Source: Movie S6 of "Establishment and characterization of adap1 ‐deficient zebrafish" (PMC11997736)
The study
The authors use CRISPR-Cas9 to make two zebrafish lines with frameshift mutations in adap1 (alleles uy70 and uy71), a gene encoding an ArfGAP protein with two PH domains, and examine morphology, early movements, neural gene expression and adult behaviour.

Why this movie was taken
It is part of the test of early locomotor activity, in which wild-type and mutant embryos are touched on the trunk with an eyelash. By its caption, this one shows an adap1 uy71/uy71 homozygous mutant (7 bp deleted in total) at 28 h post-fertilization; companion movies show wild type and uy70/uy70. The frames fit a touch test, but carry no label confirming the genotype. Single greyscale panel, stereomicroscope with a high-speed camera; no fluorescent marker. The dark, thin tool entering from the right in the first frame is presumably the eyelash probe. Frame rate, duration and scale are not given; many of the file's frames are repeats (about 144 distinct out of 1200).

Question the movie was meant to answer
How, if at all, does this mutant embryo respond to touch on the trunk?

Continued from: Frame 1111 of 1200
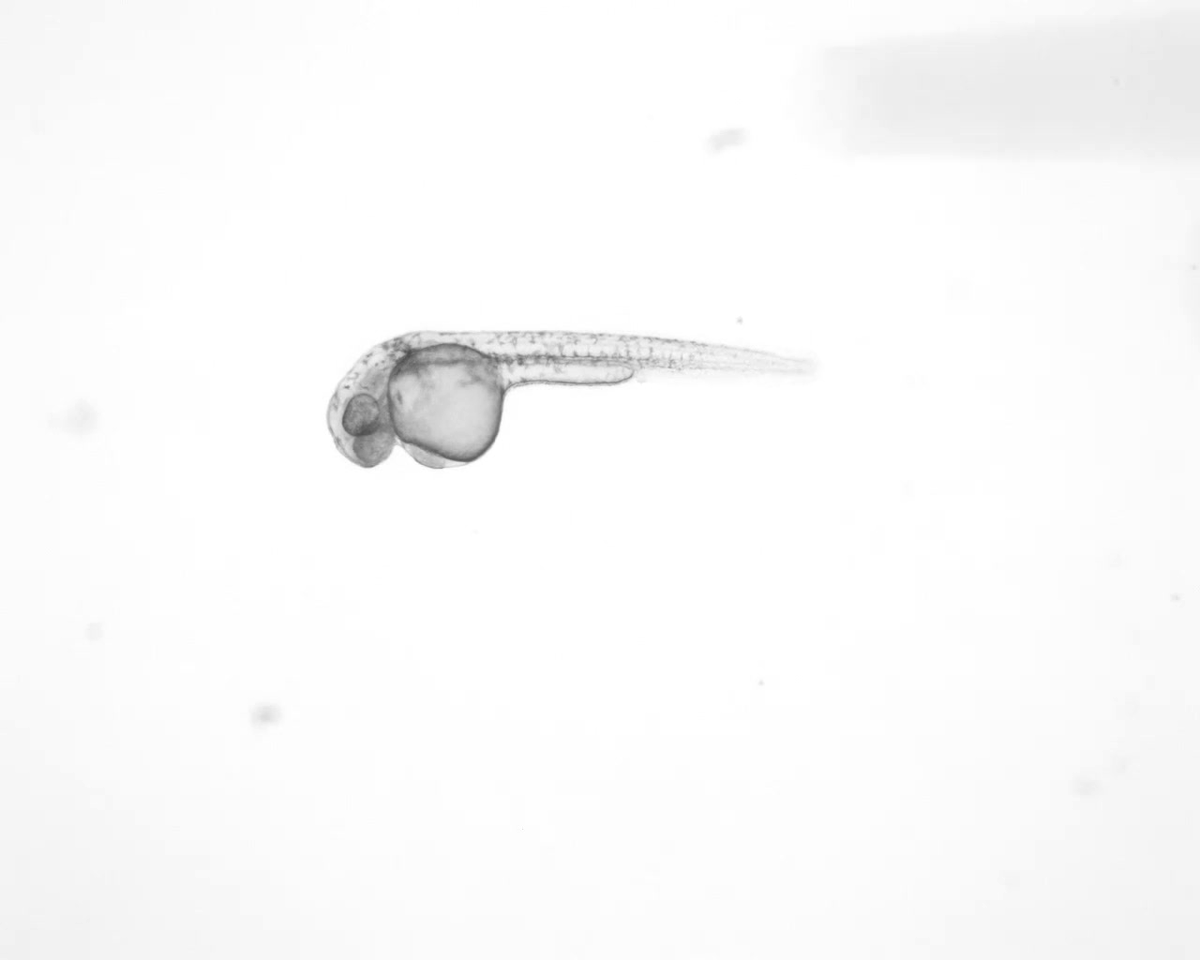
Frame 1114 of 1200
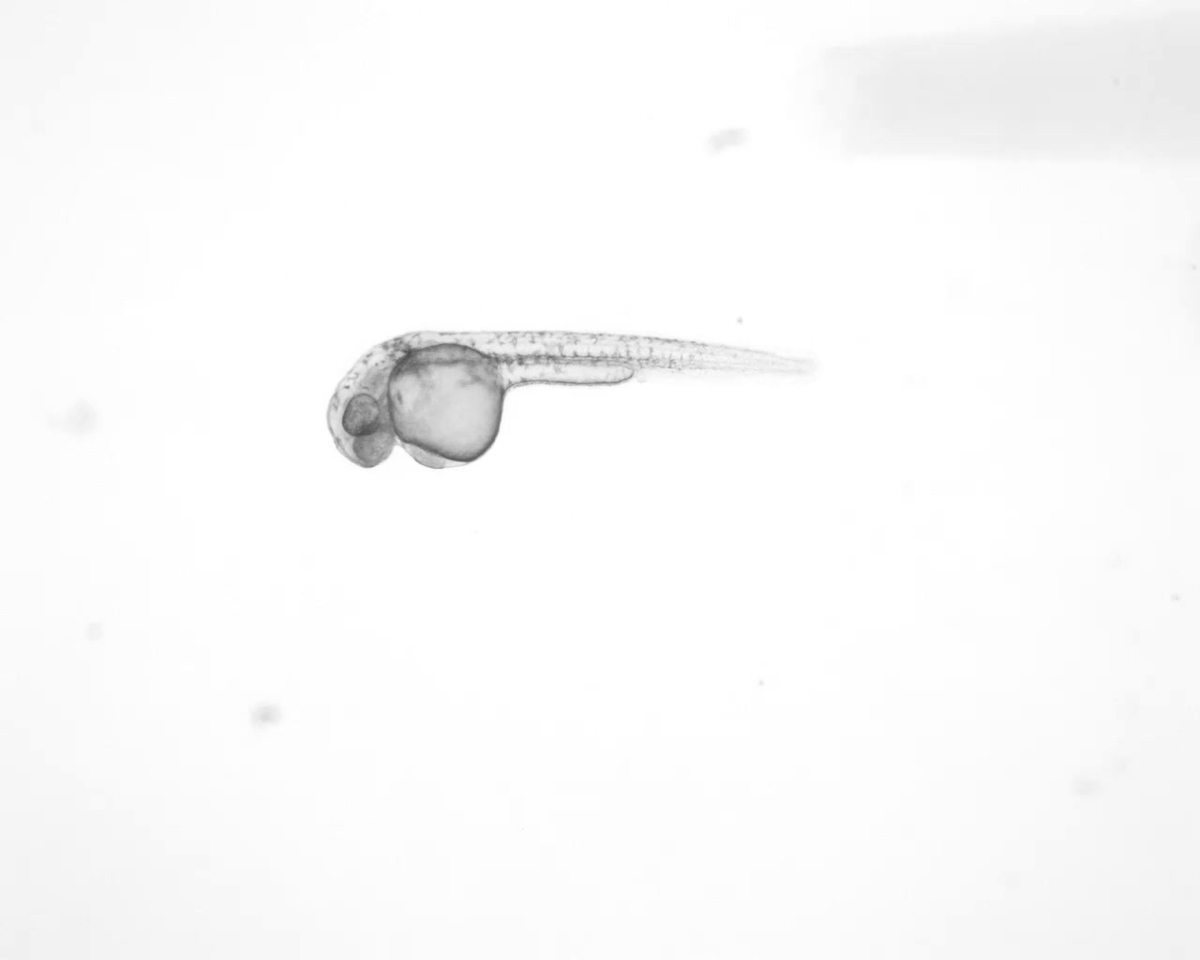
The embryo stays at rest: head, yolk, trunk and tail keep their outline and position, with no coil, twitch or swimming stroke. The tail tip and the particle just dorsal to it also hold their places, as does the blurred shadow of the probe or its holder.

With about 144 distinct images spread over 1200 frames, three frames may well fall within a single repeated image. This stillness therefore adds almost no independent evidence that the muscles are quiet or that the slow drift of the tail has ended. The reading is unchanged: one touch, one brief coil and counter-bend, then rest, with nothing new about loss of Adap1.

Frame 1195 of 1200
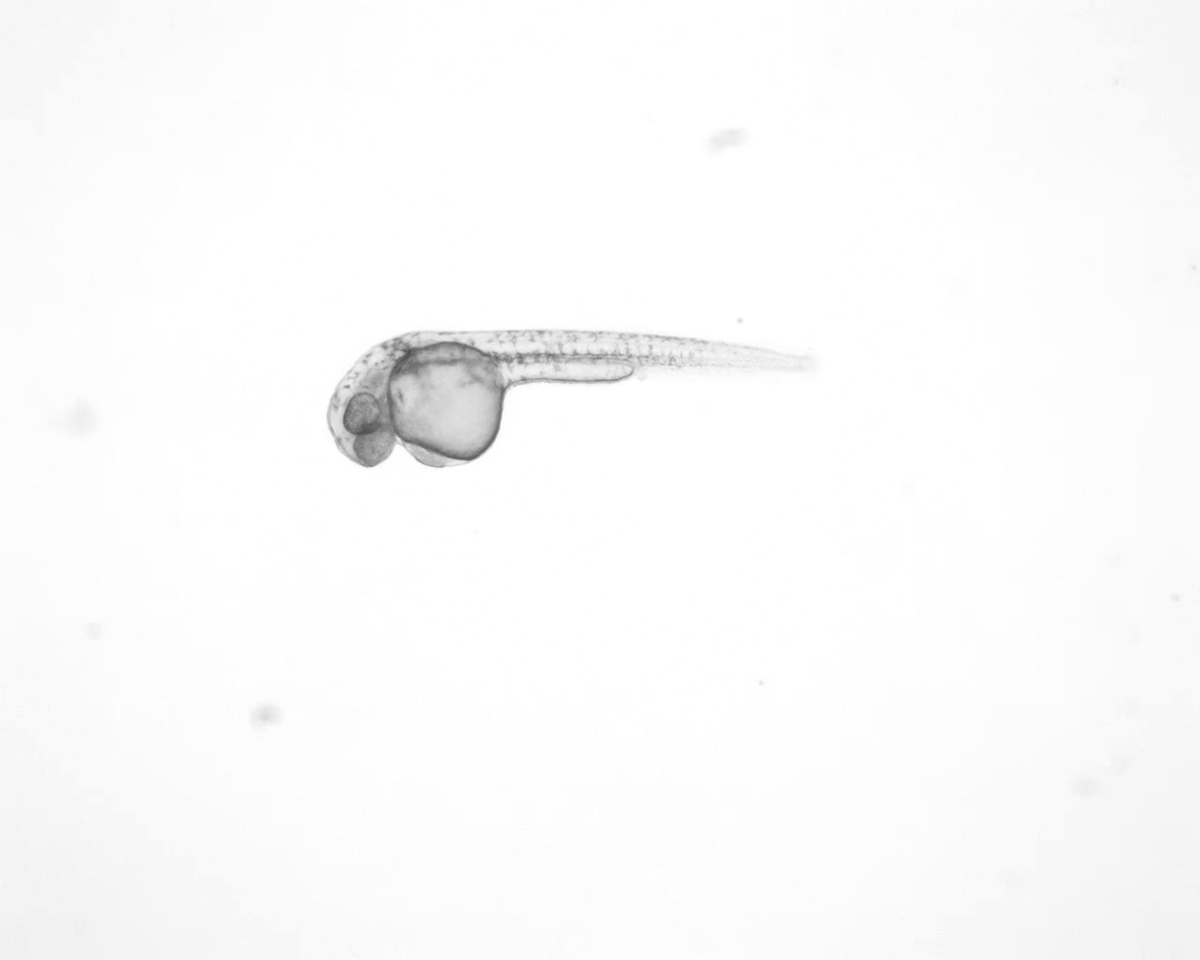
The embryo stays at rest to the end of the record, with no coil, twitch or swimming stroke. The slow pivot has not stopped: the tail eases dorsally by about another tenth of its thickness while the head barely moves, with the probe gone and the nearby speck still. This points to passive settling on the yolk more than to flow from the probe. The shadow of the probe or its holder slides out of view by about frame 1168 without evoking a contraction; embryos near this age can respond to intense flashes [PMC12338983], but a faint, slow shadow is a weak stimulus.

Across the movie, one skin contact was followed by a deep coil, a counter-bend, a short glide and lasting quiet. If the genotype is as captioned, the chain from skin sensory neurons through hindbrain and spinal circuits to segmental muscle works without functional Adap1, at least for this response. Maternal adap1 product or related genes might compensate. One trial without a known frame rate cannot reveal subtle changes in threshold, latency, speed or swimming duration; those need repeated trials alongside wild type.

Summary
A zebrafish embryo at this age senses touch through Rohon-Beard and trigeminal endings in the skin. From other work, these excite hindbrain and spinal neurons, which activate segmental muscle on one side while crossed inhibition restrains the other. The movie shows only the resulting movement. The embryo rested through the probe's approach; contact behind the head came by about frame 375, head and yolk shifted very slightly by 395, and the body stayed straight through 403. By 405 the anterior trunk was bending, and by 424 the body had closed into a deep C with the tail at the head. By 444–454 it had opened into an S, and from about 455 the tail followed the trunk into a counter-bend, probably driven by the opposite flank. The tail unbent by about 505–525 while the embryo glided forward, nearly stopping after about frame 550. It then stayed quiet to the end, apart from a slow, probably passive pivot of a few degrees about the head, from about frame 795 on. Frame numbers do not give real time here.

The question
The movie answers partly. Touched just behind the head, this embryo responds with one deep coil (405–424), a counter-bend (444–475), a short forward glide (to about 550) and a return to rest (625 onward). Stillness before and after makes a spontaneous coil unlikely. If the captioned genotype is right, functional Adap1 is not required for touch detection, a strong coil, a probable counter-bend or recovery. No sustained swimming is visible. In other work, touch after 21 h evokes two or three alternating contractions, with swimming added by about 28 h [PMC4925712], so a coil and one counter-bend is at most the less mature form of a normal response.

The companion wild-type embryo also coils, counter-bends more deeply, swings its tail past straight again and ends about three yolk diameters away, against about one here. The uy70/uy70 embryo coils and unrolls without a clear counter-bend, moving under one diameter. With one embryo each and no frame rate, this ordering cannot be credited to genotype.

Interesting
First, the embryo ends about 90° from its starting direction, its head pointing away from the probe, and its yolk displaced by roughly one diameter. The coil and counter-bend may together steer an escape even without sustained swimming. I am sure of the turn but not that it is directed; touching many embryos on either side would test this.

Second, apparent contact precedes the bend by only about three distinct images, and the slight shift of head and yolk comes just one image before it. Firm indentation, rather than first contact, may be what reaches threshold, or the shift may be the start of contraction. Confidence is low; calibrated force probes, side-view imaging and known timing, with wild-type siblings, would decide.

Third, the response stops after about one bend each way and carries the embryo less far than the wild type shown. This resembles the double coil, one bend per side, of slightly younger embryos [PMC8492062], but a weak stimulus or a subtle mutant effect could also explain it. This embryo has clear melanophores while the two companions look unpigmented, so stage, strain or treatment may differ too. Counting bends and distance in blinded, genotyped, stage-matched siblings, with motor-nerve recordings, would separate these.

